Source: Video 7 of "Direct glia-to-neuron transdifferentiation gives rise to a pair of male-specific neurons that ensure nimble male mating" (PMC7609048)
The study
The authors examine a pair of neurons in the adult male tail, called PHD, and test what they do in mating by killing them with a laser microbeam and filming the males with mates. Ablation was done at one day of adulthood and mating was tested the next day.

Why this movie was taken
It is an example of a male without PHD neurons, to be compared with intact males filmed in the same way. It is a single greyscale transmitted-light panel with no fluorescent marker shown. Printed labels mark the male, the hermaphrodite and the hermaphrodite's vulva. The mating assays used paralysed unc-51(e369) hermaphrodites as mates; the caption does not state the mate's genotype here. A clock in seconds is printed at top left (0 sec in the first frame, 43 sec in the last usable one). Playback is 40 fps, stated as sped up x2; many frames are duplicates. No scale is given.

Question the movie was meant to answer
How does a male lacking PHD neurons move along its mate's body, relative to the vulva, during mating?

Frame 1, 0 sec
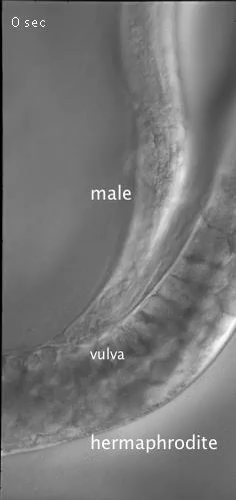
Two adults are engaged in mating, a behaviour the male steers largely with his tail. In C. elegans, ray sensory neurons in the tail fan detect the mate, and the male presses his tail against her and backs along her body, turning at her ends. Hook and other tail neurons recognise the vulva and stop him, and postcloacal sensilla help hold him there while the spicules prod until they enter and sperm can be transferred. If prodding fails, he has to shift along her and relocate the vulva, which requires switching between backward and forward movement without losing contact. This male lacks the PHD pair, so the test is whether he can still make those movements around the vulva smoothly.

At the start, he has already found his mate: his body curves in and his tapering tail lies closely along her surface, reaching the labelled vulval region. Contact and posture therefore appear intact, though one frame cannot show whether he is scanning, pausing or prodding, and I cannot resolve the spicules. The row of large compartments inside her, near the contact, is probably oocytes or embryos, as expected in an adult. The ablation itself cannot be verified in this unlabelled view, so intact males are the necessary comparison.

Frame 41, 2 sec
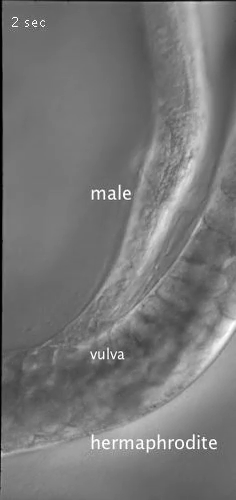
The male holds his tail against the vulval region while the body ahead of it bends sideways toward the hermaphrodite, narrowing the gap between them by roughly half his body width. Because the mate barely moves, the displacement is mostly his own. It builds steadily over the two seconds, which fits graded contraction of his body-wall muscles better than a sudden withdrawal. Granular tissue in his trunk, probably gut or gonad, also shifts slightly headward. That could be the beginning of forward movement, but a bend pivoting on an anchored tail would look much the same.

His tail keeps close contact throughout, so anchoring and bending the trunk are separable here. In other work, ray and postcloacal sensory input sustains this kind of contact, and its persistence suggests that input still works without PHD. He has not clearly left the vulva or reversed, so this interval does not yet test the smoothness of his repositioning.

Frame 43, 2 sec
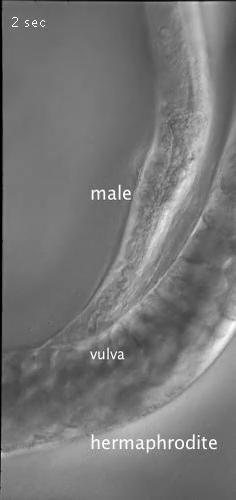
The male remains at the vulval region, and within this same clock second his trunk leans only slightly further toward his mate, probably through continued uneven contraction of the body-wall muscles on his two sides. The bend ahead of the contact moves by a small fraction of his body width, while his tail and the hermaphrodite's surface stay almost in register, so he is still pivoting on an anchored tail.

The granular tissue in his trunk again lies slightly headward and its texture changes, but the nearby body outline does not advance with it. This weakens the forward-movement reading I offered earlier. The internal organs may be sliding within the body wall as it bends, or a slight roll may be bringing different tissue into focus. Neither requires travel along the mate. Without PHD he can evidently hold contact while adjusting posture, but no relocation has yet been tested.

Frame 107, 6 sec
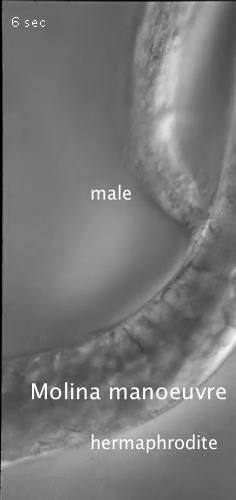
The male now switches to forward movement and leaves the vulva, still touching his mate, but he does so after a false start. Until about 4 sec he stays there with only small postural shifts. Then his tail and the trunk tissue ahead of it slide together toward his own head by about 0.4 of his body width, slip partly back, and after 5 sec set off for good. By 6 sec his tail has moved along her, toward her tail end, by about three of his body widths, and the trunk just ahead of it arches away from her. She barely moves, so he does the travelling. His clean departure shows that his spicules are not lodged in the vulva, fitting unsuccessful prodding, although I cannot see the spicules.

The printed label calls this the Molina manoeuvre, a forward excursion expected to be followed by backing to the vulva. In C. elegans, forward movement depends largely on B-type motor neurons and backing on A-type, so descending command has probably shifted between them, perhaps hesitantly at first. Without PHD he can therefore still start the manoeuvre. Contact has narrowed to the tail end, so holding on and returning smoothly are the parts still to be tested.

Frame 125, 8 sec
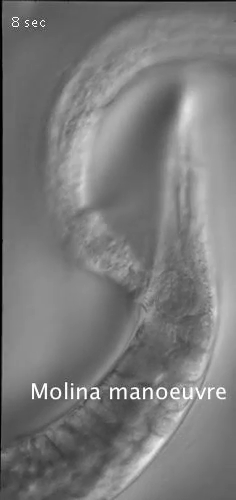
The male is still on the outward, forward leg of the manoeuvre, but he has slowed. His tail gains roughly one more body width along the hermaphrodite, measured against her internal tissues, after about three body widths in the earlier departure. Most of the apparent travel is both animals shifting together in the field, probably because the view was moved to follow them.

He holds on with little more than his tail tip. The trunk arches away and then curves over her tapering end, while the tail bends sharply back to meet her. Sustaining this posture probably needs strong ventral muscle contraction near the tail, along with continued contact sensing by the rays. Losing PHD has therefore not broken contact during forward movement.

The slowing could precede a switch to backing, but he has not reversed. The return to the vulva, where control of the bent tail may matter most, is still untested.

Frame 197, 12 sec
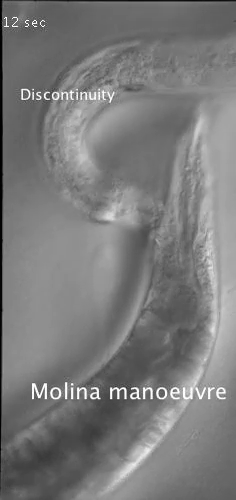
The male's forward run breaks up into go, stop and go. From 8 sec to a little after 10 sec he keeps sliding toward his mate's tapering end, about a body width along her. He then stalls for a little over a second with his tail almost fixed against her tissues, and late in 12 sec he moves off again, gaining about another third of a body width. The authors' discontinuity label comes on at 10 sec, as this slide is dying away. The slowing I noted earlier therefore did not lead to backing; it came before more forward travel.

His tail tip stays on her through the stall while the trunk forms a tight hook, so the interruption is in locomotion, not in contact. Forward drive probably lapsed briefly and resumed. One possibility is that, without PHD, the motor circuit lacks feedback about tail bending and cannot keep propulsion matched to posture. Friction or spontaneous pausing could also produce a stall, so the comparison with intact males matters. He has not yet begun the return to the vulva.

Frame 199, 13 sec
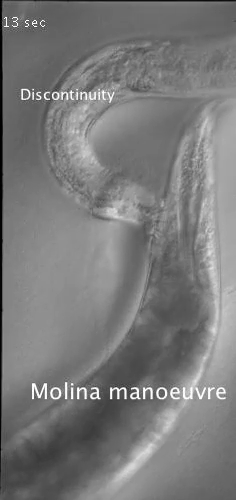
The male is still creeping forward. Only about an eighth of a second passes here, and in it his tail shifts toward his mate's tapering end by about a twentieth of his body width, a pace similar to his 8 to 10 sec slide, so the run has picked up again after the stall. The trunk arch moves headward with the tail, by as much or slightly more, so the two are advancing together rather than the trunk pulling against a fixed tail.

His tail keeps the fold it has carried since about 8 sec: a sharp kink just ahead of the tail with a dark crease on its inner, probably ventral, side. It looks crisper now because focus has returned, not because the bend has changed. Strong ventral contraction near the tail would hold such a fold while forward drive continues, and keep the tail turned back onto her. Her tail end also begins to lean slightly away from him, perhaps displaced by his movement. Without PHD he still keeps contact while moving, but he has neither reversed nor begun returning to the vulva.

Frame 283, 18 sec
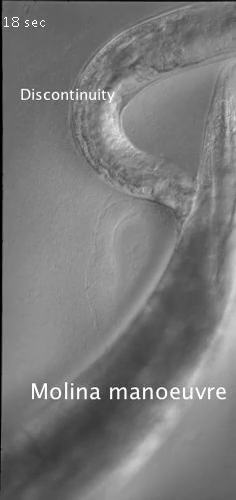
The male finishes his forward run and then stalls. From 13 to about 14 sec his tail slides roughly another half body width toward his mate's tail end, with the trunk moving headward alongside it. As he slides, the kink just ahead of his tail opens into a smoother arch and its crease fades, so the bend probably spreads along the trunk as ventral muscles near the tail ease and forward drive draws the body on. A slight roll or change of focus could also hide the crease.

From about 14 sec he stops advancing. Up to 18 sec his tail tip stays close to the start of her darker gut and settles back by no more than about a sixth of his body width, too little to call backing. Most of the later movement is shared: her tapering end swings sideways, away from his trunk, by about two-thirds of his body width, and his tail rides with it. Without PHD he can still hold contact, but neither forward nor backward drive now seems to prevail. Whether that reflects missing tail feedback or an ordinary pause cannot be judged from this animal alone.

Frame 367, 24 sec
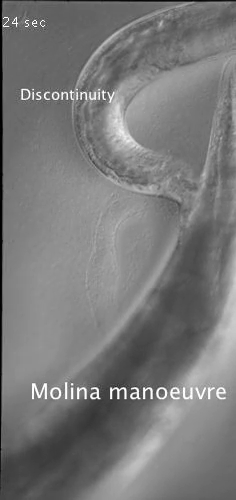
The male stays parked near the start of his mate's darker gut for these six seconds, neither going further forward nor starting back toward the vulva. His tail keeps its place against her tissues to within a small fraction of his body width, and the arch of his trunk barely changes. The small change at the tail comes mainly between 18 and 19 sec, when internal detail near the contact becomes clearer, probably from a slight roll or focus change.

Locomotion has therefore been nearly stopped for about 10 seconds, much longer than the first stall. He does not go limp or let go, so tonic muscle contraction, especially on the inner side of the bend, is probably holding the posture. Without PHD, contact and posture persist while the switch to backing is delayed. Missing tail feedback could cause that delay, but a spontaneous pause remains possible.

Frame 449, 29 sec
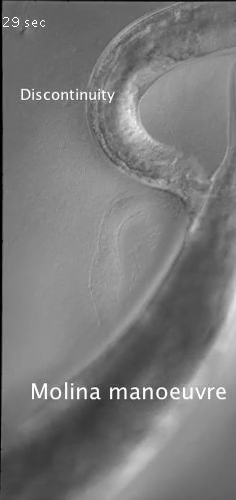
The male remains stalled, and the main change is now in his mate, whose tail turns under his grip. Until about 26 sec both animals barely change. Then, mainly between 27 and 28 sec, the lengthwise lines inside her tail beyond the dark gut pass out of view, her broad taper narrows to a thin spike with a bend just beyond his contact, and her dark gut slides headward by about a third of his body width. The mark in the agar beside them keeps its clarity, so a roll or twist of her tail fits better than refocusing, with some true bending possible.

His tail tip moves only about a tenth of his body width, and tissue in his arch creeps headward by about a quarter, so he has not clearly travelled along her. His tail may be pressing on her and turning her, or she may be moving weakly herself, even if she is a paralysed mate. Locomotion has now been nearly stopped for about 15 seconds, so the prolonged delay before backing continues. Persistent contact still argues that losing PHD spares his grip, whereas the switch to smooth backward movement is not yet seen.

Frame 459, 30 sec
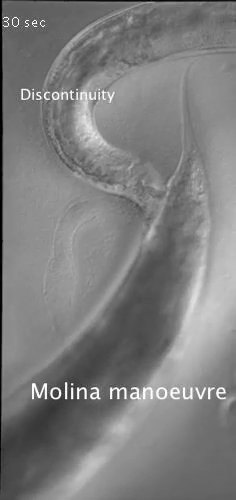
The male is still stalled on his mate, with neither forward movement nor backing. Both animals and the faint curved impression beside them, probably a mark in the agar, shift together by nearly one male body width. The move to one side is therefore almost entirely a recentring of the view. Against the mark and her tissues, his tail contact and arched trunk hold nearly the same position and curvature, so tonic body-wall contraction is probably still sustaining the posture, about 16 seconds into the delay.

The recentred view shows where he has stopped. Her body narrows just beyond the contact into a thin tail spike, so what I called the "start" of her darker gut is its posterior end, close to where her anus should lie. His forward run therefore carried him almost to her tail. Reaching that narrow end need not stop a male for long: an intact male in the authors' Video 5 also went to his paralysed mate's tapering tail, crept and paused there for about three seconds, and then backed away. One intact animal cannot exclude a contribution from her shape. The return to the vulva has not begun.

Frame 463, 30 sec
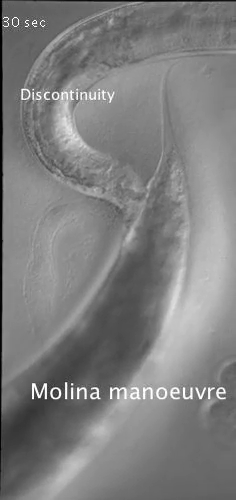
The male is still stalled near his mate's anus, and nothing in the mating behaviour changes within this clock second. Both animals and the mark in the agar move together by the same amount, about a third to a half of his body width, so the view is still being recentred. Against her tail spike and the posterior end of her gut, his tail tip does not slide, and his arch keeps its curvature.

The missing slide is what shows that he is stalled. The unchanged arch adds less, because in mating males the body's bending wave normally does not reach the tail and can be absent from the posterior half even while they back (PMC3618225). His muscles are probably holding a static contraction here, but what the rest of his body is doing lies outside the view. Without PHD he keeps his grip and posture but does not yet start backing, although such a brief interval cannot separate a PHD effect from an ordinary pause.

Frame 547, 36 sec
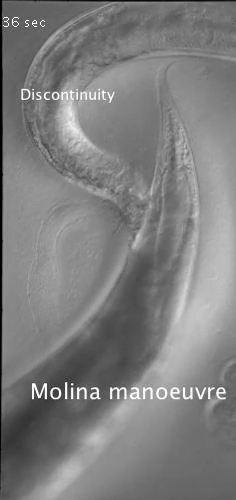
The male is still stalled near his mate's anus, about 22 seconds into the delay, while her tail turns beneath his grip again. Mainly between 32 and 34 sec, its outline broadens and tapers more gradually, and lengthwise lines, perhaps rectum, muscle or cuticle ridges, come back into view beyond her dark gut, much as they looked before 27 sec. The nearby agar mark stays equally clear, so a roll back fits better than refocusing alone. She could be moving weakly herself, or his sustained press could be twisting her.

The thin spike I placed just beyond the contact was therefore partly an effect of viewing angle, although the end of her dark gut still lies close to his tail.

For most of the interval his tail keeps its place to within about a tenth of his body width. Only in the last half second do his tail and arch begin to stir, tissue near the tail shifting tailward by about a tenth to a fifth of a body width. Without PHD he holds on even as the surface under him turns, so his grip adjusts; sustained backing has not yet been seen, but it may be about to start.

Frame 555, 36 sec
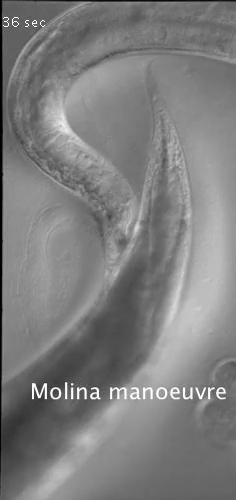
The male finally begins backing toward the vulva, ending roughly 22 seconds of near-stall. His tail slides away from his mate's tail spike, from near the posterior end of her gut onto its darker part, by about three-quarters of a body width after allowing for the small shift shared with the agar mark. Almost all of this comes late in the interval, and her tail is only slightly displaced, so he is doing the travelling. The authors' discontinuity label goes off as this movement starts.

Granular tissue in his trunk moves tailward too, so his posterior trunk is following the tail rather than the tip simply uncurling. Backward drive has probably now taken over; in other work ray input reaches the backward command neurons through the male interneuron PVY (PMC3618225), and these drive the A-type motor neurons. His tail also comes to lie more closely along her, which may improve traction and ray contact.

Without PHD, then, backing is not abolished; the switch into it was interrupted and delayed. Whether the return will be smooth is still untested.

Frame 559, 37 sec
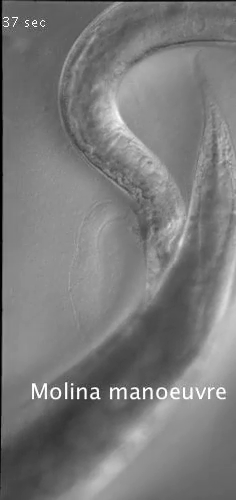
The male keeps backing toward the vulva, gaining about another half body width along his mate, with slightly more progress late in the interval. Most of the apparent sideways travel is shared with the agar mark and comes from recentring, but his tail tip moves farther from her tail spike while she barely shifts.

Granular tissue in his posterior trunk slides tailward while the arch stays nearly fixed. Tissue is therefore probably feeding through a standing bend: relative to his body the bend moves headward, as expected when backward drive recruits muscles in sequence. The tip advances more than the upper end of the contact, so flattening of his tail against her adds to the gain.

Once started, backing has thus persisted without PHD, at least briefly, and without loss of contact. He has recovered only a little over one of the roughly six body widths travelled outward, so most of the return remains untested.

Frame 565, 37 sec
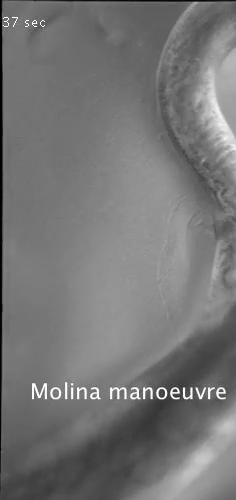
The male keeps backing toward the vulva and gains roughly another half body width. His tail comes closer to the agar mark, so this is real travel within a much larger recentring of the view. Progress is fairly continuous, with the largest step late, and there is no new stall.

The tail and the trunk just ahead of it advance, while the top of the arch stays nearly fixed or drifts slightly the other way. The bend is therefore unfolding near the tail as well as letting the trunk feed through it. Backward drive is probably still recruiting body-wall muscles in sequence, with fine creases on the arch's inner side suggesting compression there. His mate yields slightly sideways, perhaps to his push.

Without PHD, backing now looks sustained once under way, which places the clearest disruption so far at the switch into it. Her tail spike has left the view and most of the contact is cut off, so grip is harder to judge, and he has not yet reached the vulva.

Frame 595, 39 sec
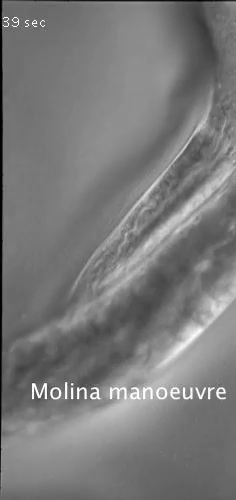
The male makes his fastest backing run so far, covering about two and a half to three body widths toward the vulva. The background marks stay nearly fixed until a late recentring, so most of this displacement is his own. Progress is quickest around 38 sec, then eases without a clear stop.

The high arch opens as his posterior trunk feeds through the bend and his tail straightens into a long, close contact along her. Backward drive, probably through A-type motor neurons, is now being converted into sliding, with the straight tail likely improving traction and ray contact. The refractile lengthwise band in his tail sharpens with a focus change, so I would not read it as spicule protrusion.

This supports the earlier view that, without PHD, the disruption falls mainly on starting the return. He appears to have recovered most of the outward distance, but the vulva is not recognisable here; locating it and stopping remain untested. His easing could precede either.

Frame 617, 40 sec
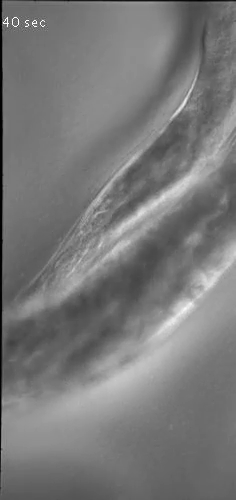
The male eases almost to a stop, then makes one more backward push of roughly a body width toward the vulva. His tail barely gains ground early on, apart from the recentring he shares with his mate, and most of the advance comes around 40 sec. Her internal tissues then stay nearly fixed, so the travel is his. Wrinkled tissue in his posterior trunk slides tailward with the tail and darker tissue follows, so backward drive has probably picked up again. His tail also lies flatter, so some of the tip's gain may be unbending or a focus change.

Added to earlier runs, this recovers about five body widths, close to the whole outward distance. The printed manoeuvre label has now gone, suggesting the authors count the return as complete, but I cannot identify the vulva here. Without PHD he can therefore travel back while keeping contact, after a halting, delayed manoeuvre; whether he stops accurately at the vulva is not yet visible.

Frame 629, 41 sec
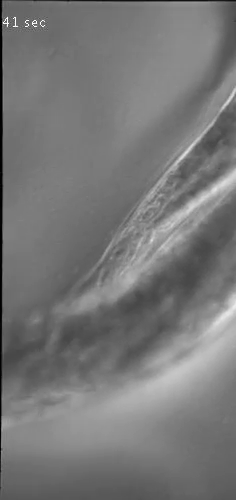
The male has stopped backing and now holds his place on his mate. His tail and her internal tissues shift together within about a twentieth of his body width, so almost all the apparent travel is the view being moved. That excursion briefly brings her narrowing posterior back into sight, confirming that his tail now lies far from where it stalled, with his trunk flat along her before arching away.

As the view follows his tail end, a pale cleft appears in her, running inward from the surface just beyond his tail tip. It is probably the vulva, although a fold or a gap between internal tissues could look similar. If so, he has arrived beside it and paused, as expected if hook and other tail neurons have sensed it and suppressed backward drive. He could instead have halted just short. The clearer texture in his tail is mainly focus, and I cannot resolve spicule prodding. Without PHD, then, a delayed return can still end close to the probable target; precise alignment remains open.

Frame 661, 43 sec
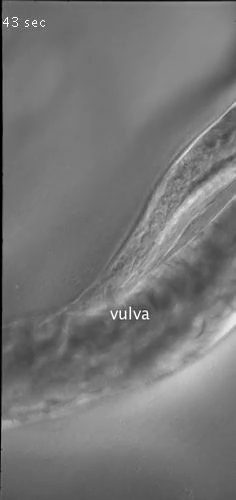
The male has ended the manoeuvre back at the vulva. The authors' vulva label now sits beside the contact, supporting arrival. Mainly around 42 sec his tail tissue shifts a last third or so of a body width toward the pale cleft, a small final adjustment that may be partly flattening of the tail, and then nearly stops. At about the same time, the trunk ahead of it takes on a more pronounced curve, probably through uneven contraction of body-wall muscles on his two sides.

A narrow wedge between his inner surface and her cuticle becomes clear, partly through sharper focus. His tapering tail reaches the pale cleft, and the same cleft with its rounded neighbour lay beside his tail before he left, so he has come back to the same place on her, to within about half a body width. Whether that cleft is the vulval opening the label does not settle, and spicule prodding is not resolvable.

Without PHD, then, he keeps contact, returns and stops near his target. The disruption lies in the broken forward run and the roughly 22-second delay before backing, consistent with a role for PHD in coordinating this manoeuvre, though one ablated male cannot establish it.

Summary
A mating male uses tail sensory neurons to keep contact with his mate and to locate her vulva, while motor circuits switch his body-wall muscles between forward and backward drive. From 0 to about 4 sec, this PHD-ablated male holds his tail at the vulva and adjusts only his posture. At 4 sec he makes a short false start, slips partly back, and after 5 sec moves forward along his mate toward her tail, beginning what the authors label a Molina manoeuvre. The run slows, stalls for a little over a second around 11–12 sec, resumes, and ends at about 14 sec close to the posterior end of her gut. For about 22 seconds he holds a nearly static arch with his tail on her, even as her tail appears to turn one way (27–28 sec) and back (32–34 sec). At 36 sec backing begins, probably through A-type motor neurons. His trunk feeds through the bend, backing is fastest around 38 sec, and a brief easing precedes a last main push around 40 sec. By 41 sec he has stopped; after a small adjustment around 42 sec, his tail lies at the labelled vulva at 43 sec.

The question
This male leaves the vulva, travels about six body widths forward to his mate's tail region, and returns, but discontinuously. The 0 and 43 sec frames show him at the vulva before and after, beside the same internal landmark. The authors' "Discontinuity" label runs from 10 to 36 sec, covering the short stall, the last forward slide and the long stall; 37 sec shows backing under way. The whole loop takes about 35 seconds. An intact male with a paralysed mate (Video 5) also runs to her tail, lingers there for about three seconds and is back at the vulva within about ten. Forward movement, backing, contact and stopping near the target all remain possible without PHD; the clearest disruption is in sustaining the forward run and switching to backing. The movie clearly answers how this male moves, but only partly what PHD does: it is one ablated male against single intact examples, with no visible confirmation of ablation.

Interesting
1. The long stall falls where his mate narrows, near her anus. The Video 5 male turned back near the same place after about three seconds, so her shape alone need not hold a male there for 22. Confidence is high for the location and the difference between these two animals, low for the cause. Map stall positions and durations in intact, mock-ablated and PHD-ablated males, and image calcium in neurons commanding backing.

2. Contact survives the stall and both apparent turns of her tail, so holding on seems separable from propulsion. Confidence is high for persistent contact near the tail tip, moderate for the turns. Ablating ray neurons with and without PHD, then measuring contact loss and stall time, would test the separation.

3. What PHD loss removes is open. His tail carries a sharp fold from about 8 sec that opens at 13–14 sec while trunk and tail advance together, so the movie shows no mismatch between them; missing feedback about bending would have to act on the decision to move or reverse. PHD neurons also respond to the mate's sex pheromone (PMC13013886), so a missing chemical cue is an alternative. Confidence is high for the fold, low for either mechanism. Test whether PHD responds to imposed tail bending, and whether males lacking the pheromone receptor SRD-1 in PHD alone stall in the same way.

